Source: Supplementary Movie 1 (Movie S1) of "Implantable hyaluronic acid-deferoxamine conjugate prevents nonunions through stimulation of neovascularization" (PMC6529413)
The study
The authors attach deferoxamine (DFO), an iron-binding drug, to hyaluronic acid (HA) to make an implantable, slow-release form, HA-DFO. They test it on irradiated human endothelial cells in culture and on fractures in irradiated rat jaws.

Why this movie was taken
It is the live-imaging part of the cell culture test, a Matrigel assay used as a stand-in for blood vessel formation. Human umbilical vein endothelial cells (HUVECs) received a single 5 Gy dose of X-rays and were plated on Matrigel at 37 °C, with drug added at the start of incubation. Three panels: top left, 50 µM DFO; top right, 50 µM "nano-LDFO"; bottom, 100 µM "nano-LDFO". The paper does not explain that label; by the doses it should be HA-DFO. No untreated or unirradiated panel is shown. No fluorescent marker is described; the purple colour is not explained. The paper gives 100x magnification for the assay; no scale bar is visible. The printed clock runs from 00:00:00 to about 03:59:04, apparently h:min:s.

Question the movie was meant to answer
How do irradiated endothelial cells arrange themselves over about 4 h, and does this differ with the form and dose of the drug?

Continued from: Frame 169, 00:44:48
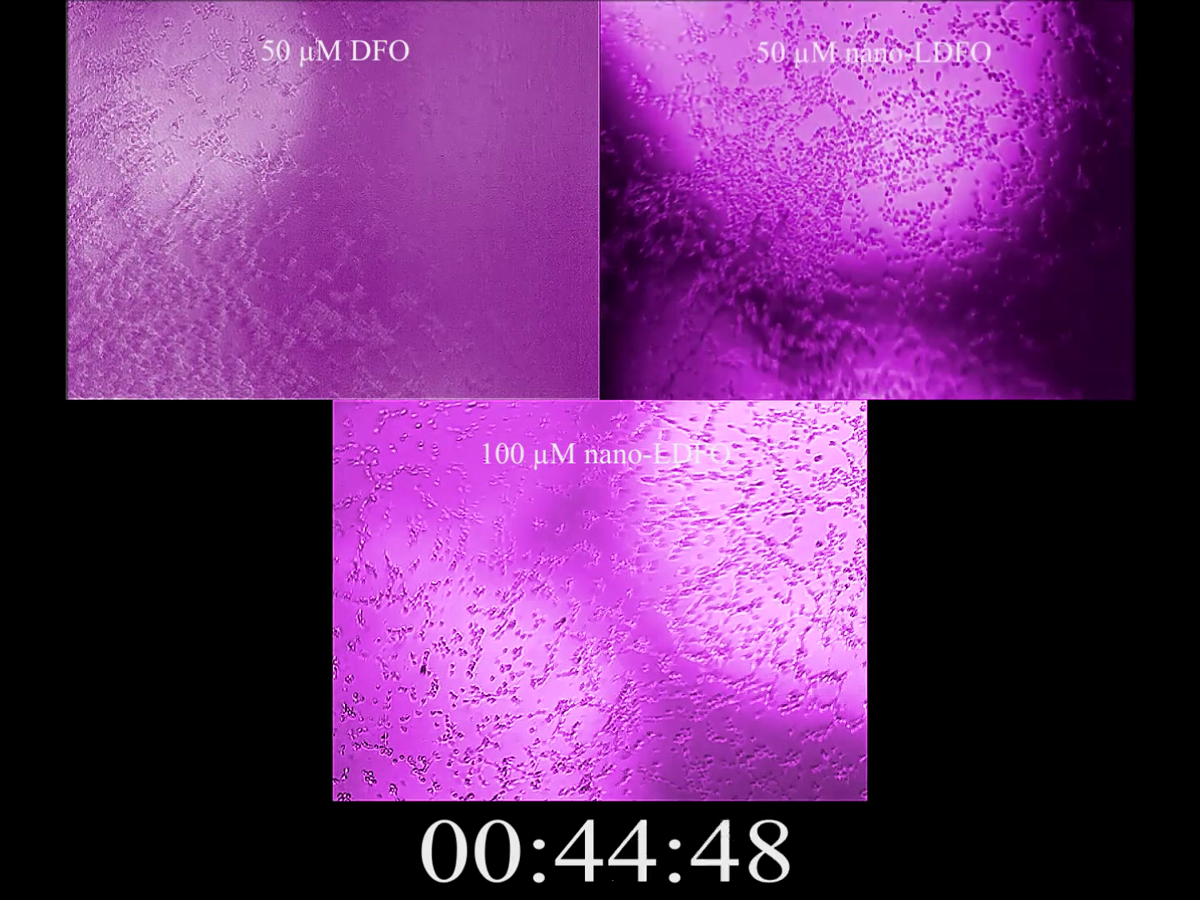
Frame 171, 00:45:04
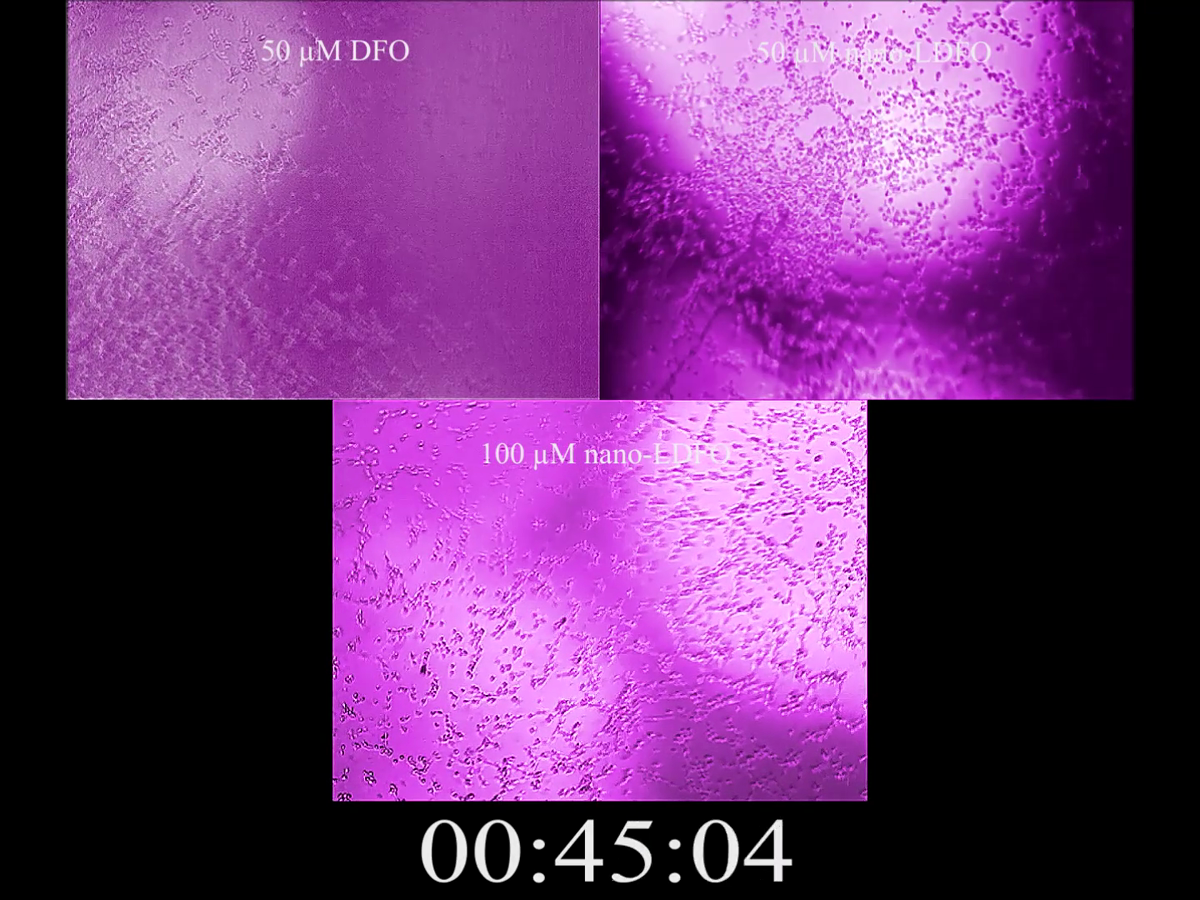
The irradiated endothelial cells do not visibly rearrange over these 16 seconds. At 50 µM nano-LDFO, the beaded chains keep the same cells around the same small gaps, and the crowded zone beside them stays packed. At 100 µM, the short, crooked rows neither lengthen nor break. At usual endothelial crawling speeds, a cell would cover well under a micrometre in this time, so the stillness says nothing about whether assembly is slowing. It does show that no chain snaps or recoils abruptly, which fits slow, sustained traction on the gel, though the frames cannot show that tension directly.

The 50 µM nano-LDFO field brightens as a whole while its cells stay in place, so their paler look there is illumination, not detachment or death. The DFO well also looks unchanged where cells can be resolved, so the treatments still cannot be told apart.

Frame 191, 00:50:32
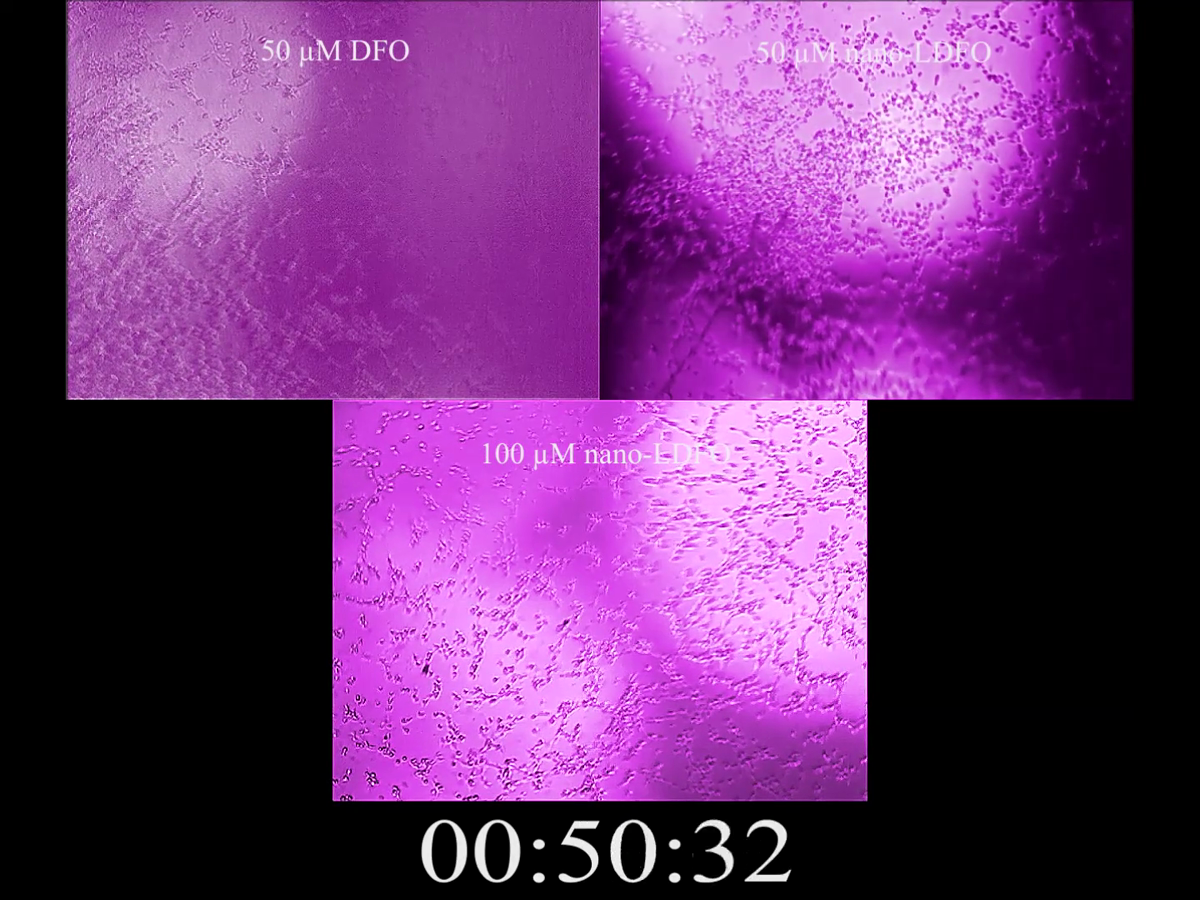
The irradiated endothelial cells keep consolidating their short rows, slowly and without a sudden step. At 100 µM, neighbouring cells gradually close up into tighter, crooked and occasionally branching chains, and the clear patches beside them become slightly better defined. The change is modest, a fraction of a cell diameter to about one diameter over five and a half minutes, which fits continued short-range crawling and traction on the gel. Many chains still end blindly, so no continuous network exists yet.

At 50 µM nano-LDFO, the beaded chains largely keep their cells and gaps, while the crowded zone stays packed. Cells there already touch many neighbours, so pulls from different sides may partly cancel, delaying the opening of gaps; that is a guess. In the readable corner of the DFO well, the beaded row between the star-shaped clumps persists. Differences in starting density and image clarity still outweigh any readable effect of drug form or dose.

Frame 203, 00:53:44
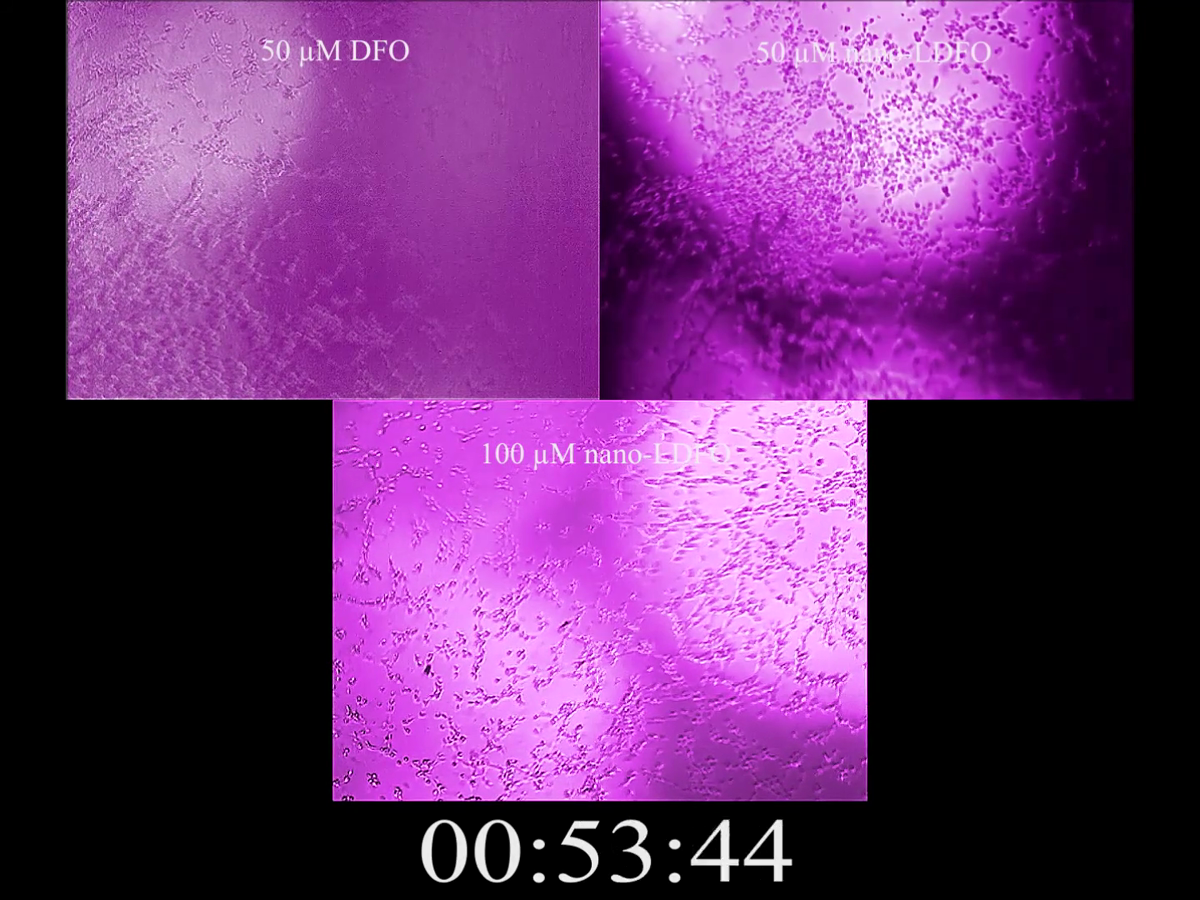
The irradiated endothelial cells mostly hold the connections they have made, with at most slight tightening of existing groups over these three minutes. At 100 µM, the crooked rows and compact clumps keep nearly the same members, and no new link clearly closes a gap. At 50 µM nano-LDFO, the crowded zone stays packed and the chains around its neighbouring clear patches remain in place; the changing brightness there comes and goes without cell movement.

Many chains have now lasted about nine minutes, which makes chance contact between passing cells less likely and favours real adhesion, probably through VE-cadherin, although anchorage to the gel alone could also hold them. Where cells are sharp, the chains still look beaded, so individual cells have not clearly stretched into the smooth cords seen in mature Matrigel networks. The readable corner of the DFO well keeps its linked clumps and the clear patches beside them, giving no readable treatment difference.

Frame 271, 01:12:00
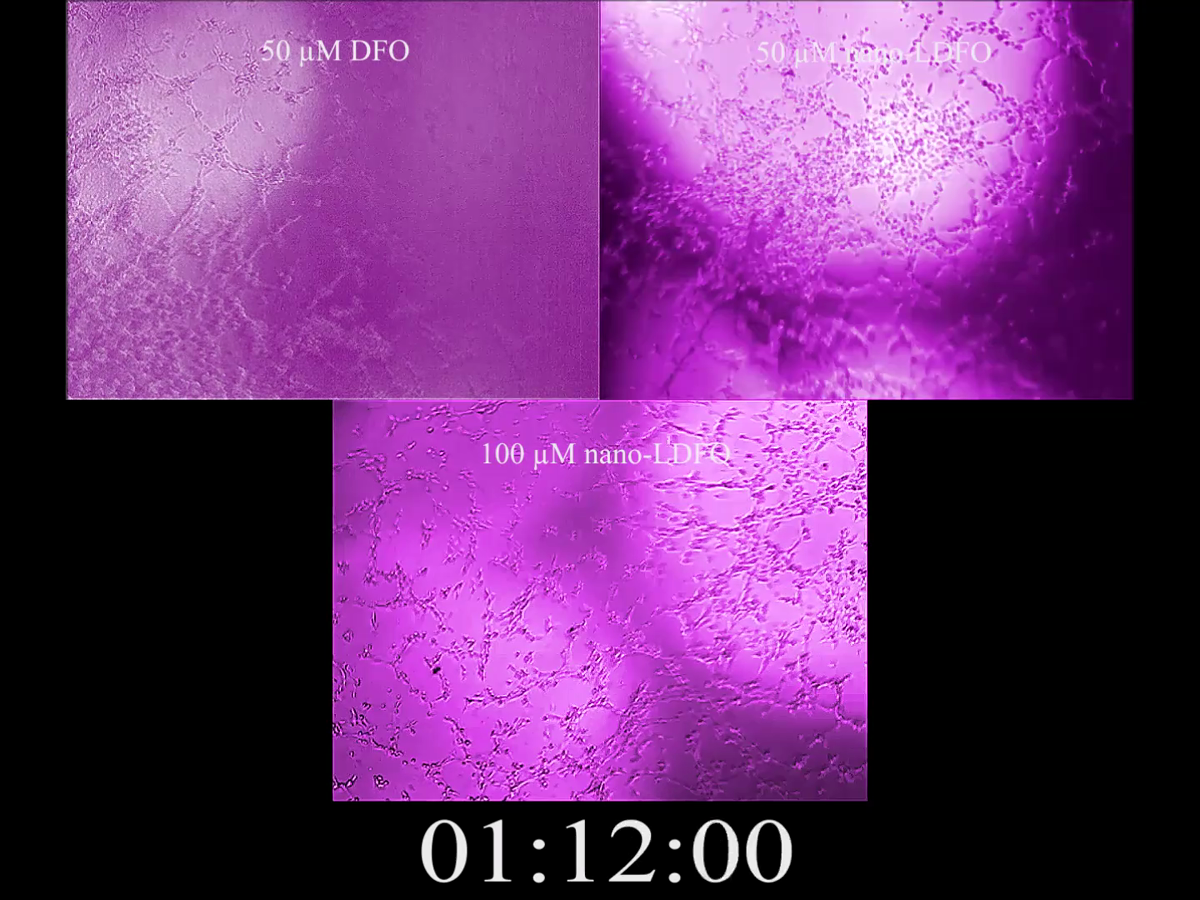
The irradiated endothelial cells now join their separate chains into the first mesh, gradually over these 18 minutes. At 100 µM, beaded rows lengthen and meet at branch points, enclosing more clear, irregular polygons while fewer single cells remain between them. In the readable part of the DFO well, cells bridge from the central clump to neighbouring rows, and thin cords now border several open gaps. Some links look slender and more continuous, so cells are probably stretching between clusters as well as crawling together.

At 50 µM nano-LDFO, the layer is also drawing together as a whole. Cells on its sparse outer side move about one cell diameter toward the crowded zone while that zone stays put, so drift cannot explain it. Chains tighten around the clear patches, small gaps begin to open among crowded cells, and the densest part lags. In other Matrigel cultures, cells and the gel beneath them move together as the cells contract it (PMC6834294), and this coordinated shift probably reflects the same pull, although the gel itself is not visible here. All three wells are progressing, and density and image quality still prevent ranking the treatments.

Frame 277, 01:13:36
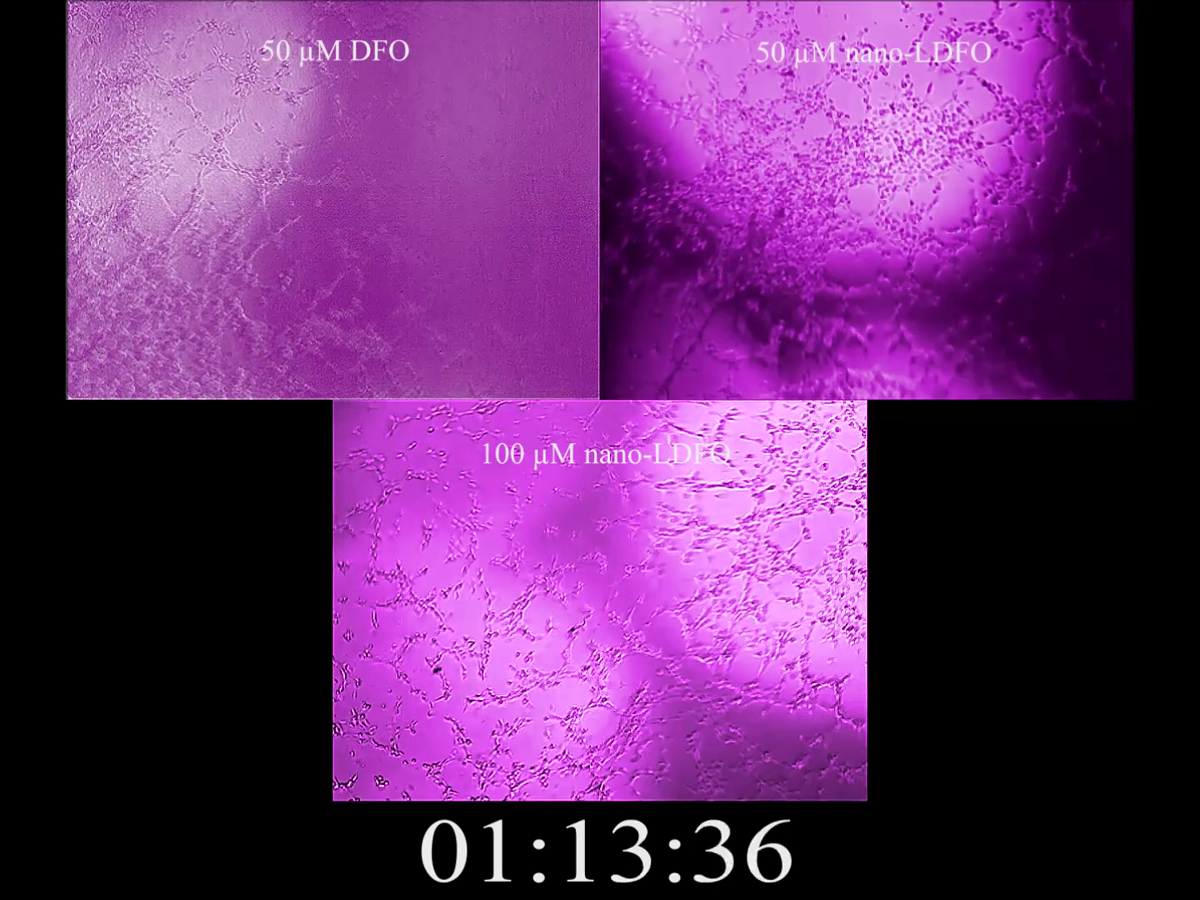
The irradiated endothelial cells hold their young mesh without visible remodelling over these 96 seconds. At 100 µM, the branch points and the rows between them keep their cells, and at 50 µM DFO the thin cords still border the same open gaps. Crawling would carry a cell only a micrometre or so in this time, so the pause does not show that the network has matured.

At 50 µM nano-LDFO, the field dims while the cells stay in place, which is illumination rather than a cell response. The clear patches beside its crowded zone keep smooth, rounded edges lined by cells. Such edges would fit cells pulling on one another around each gap, with inward and outward pulls nearly balanced, but a static outline cannot prove tension. No link breaks or recoils, and the crowded cells remain mostly rounded and unsorted into cords. Nothing new separates the treatments.

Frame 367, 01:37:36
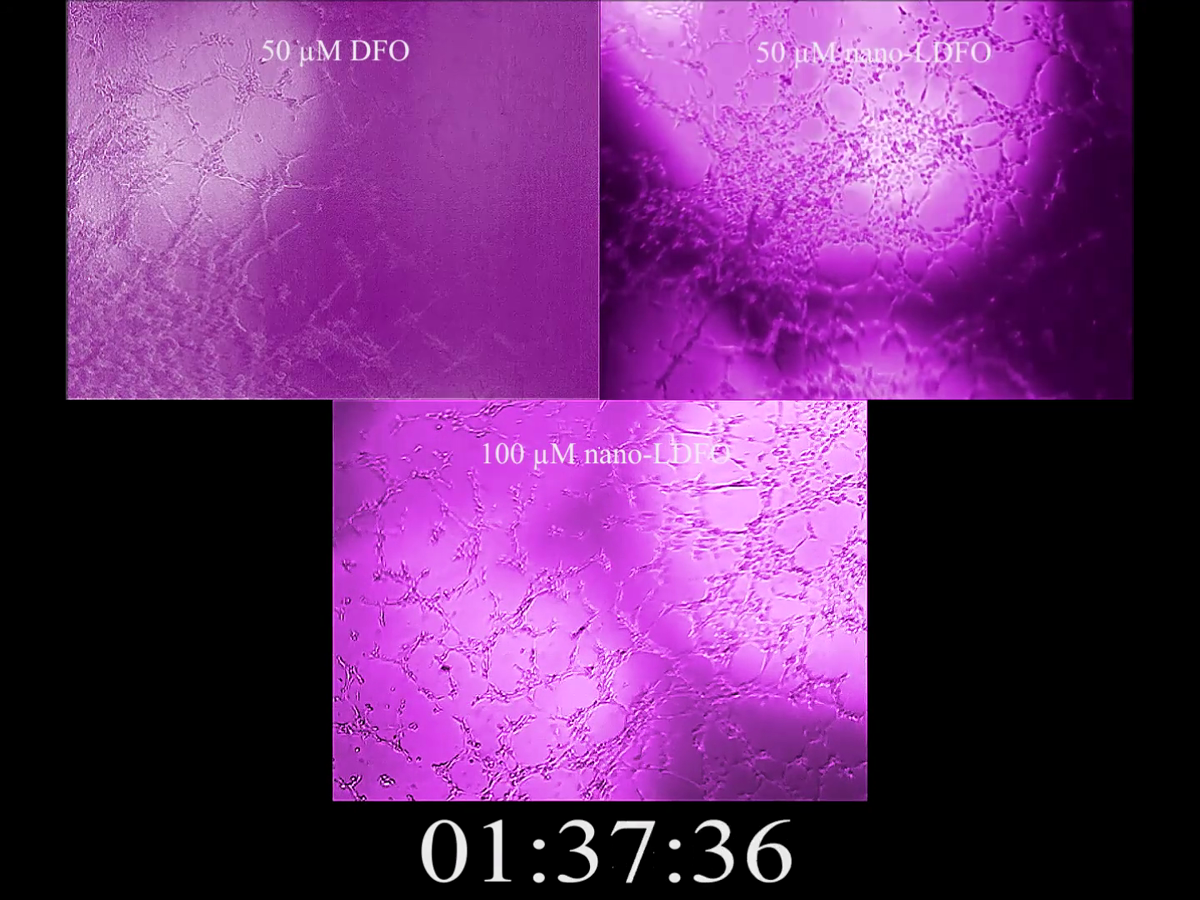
The irradiated endothelial cells are now consolidating their mesh, gradually over these 24 minutes. At 100 µM, cells gather into more continuous cords with thicker branch points, leaving fewer stragglers and cleaner polygons. At 50 µM DFO, the visible cords likewise sharpen around broad open gaps, and rounded holes become visible in its crowded part.

At 50 µM nano-LDFO, small rounded gaps open or clear within the margin of the crowded zone while its cells pack into the strands between. Meanwhile the outer cells keep moving inward by about one cell diameter and the core barely moves, so the layer is still contracting toward its densest part. Here the mesh forms by clearing holes in a crowded layer, whereas sparser cells build it by joining chains. Both could come from the same process: cells pull on the gel and one another, so thinly populated spots give way and empty while the strands between gain cells. The densest core still lags, and some sparse groups at 100 µM remain isolated, probably too far from neighbours to connect.

HIF-1α could have begun to accumulate by now, but nothing here reports it, and local density still explains the pattern better than drug form or dose.

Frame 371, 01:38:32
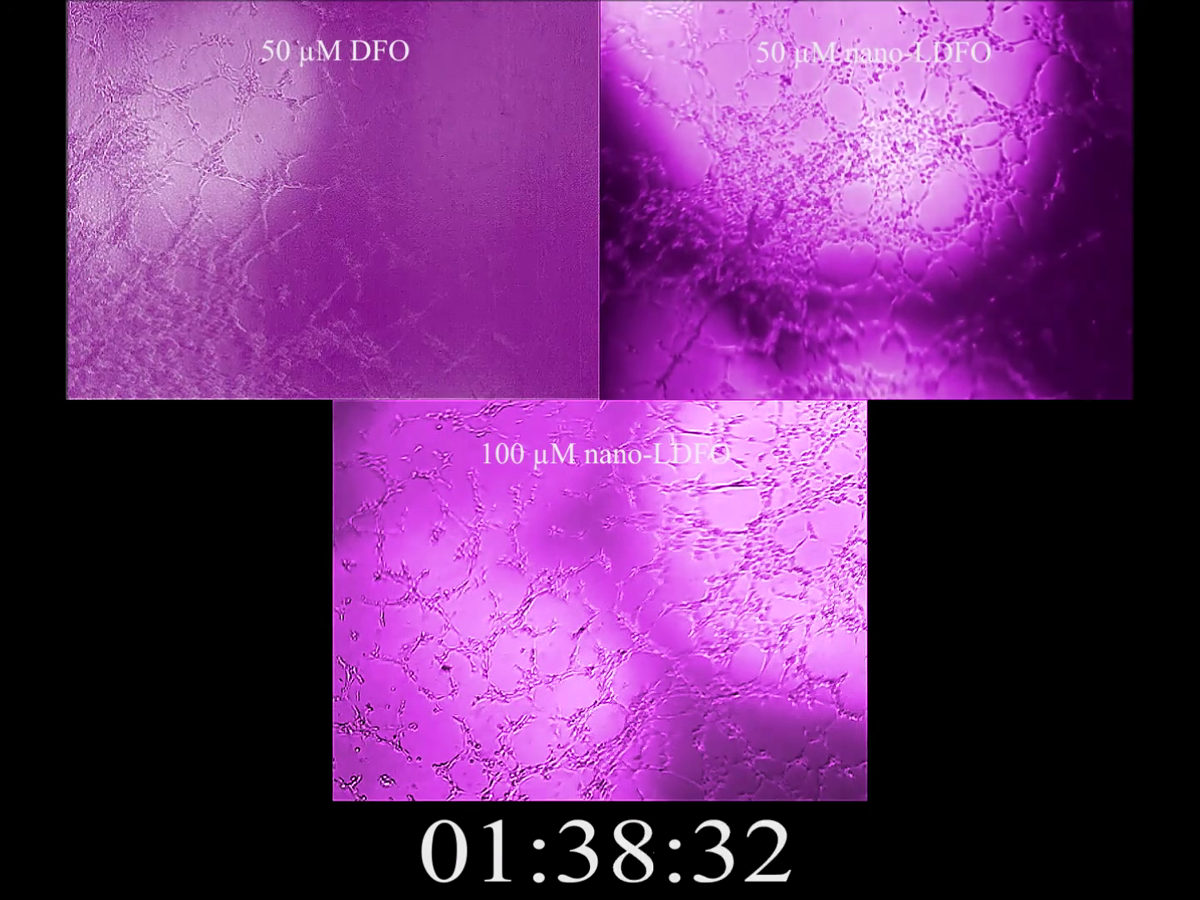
The irradiated endothelial cells hold their mesh without visible remodelling over these 56 seconds, too short for crawling to carry a cell more than about a micrometre. At 50 µM nano-LDFO, the row of rounded gaps along the crowded zone stays separated by very thin strands, and none of these strands snaps to let neighbouring gaps merge. Such narrow bridges are where a sudden failure would show most readily, so their survival fits cell contacts and gel anchorage strong enough for whatever load they carry, though the frames do not measure that load. The crowded core also stays packed, and the passing change in its brightness is illumination.

At 100 µM, cords and branch points keep their cells, and isolated groups remain unconnected. The readable DFO cords still border the same open gaps. Nothing new separates the drug forms or doses.

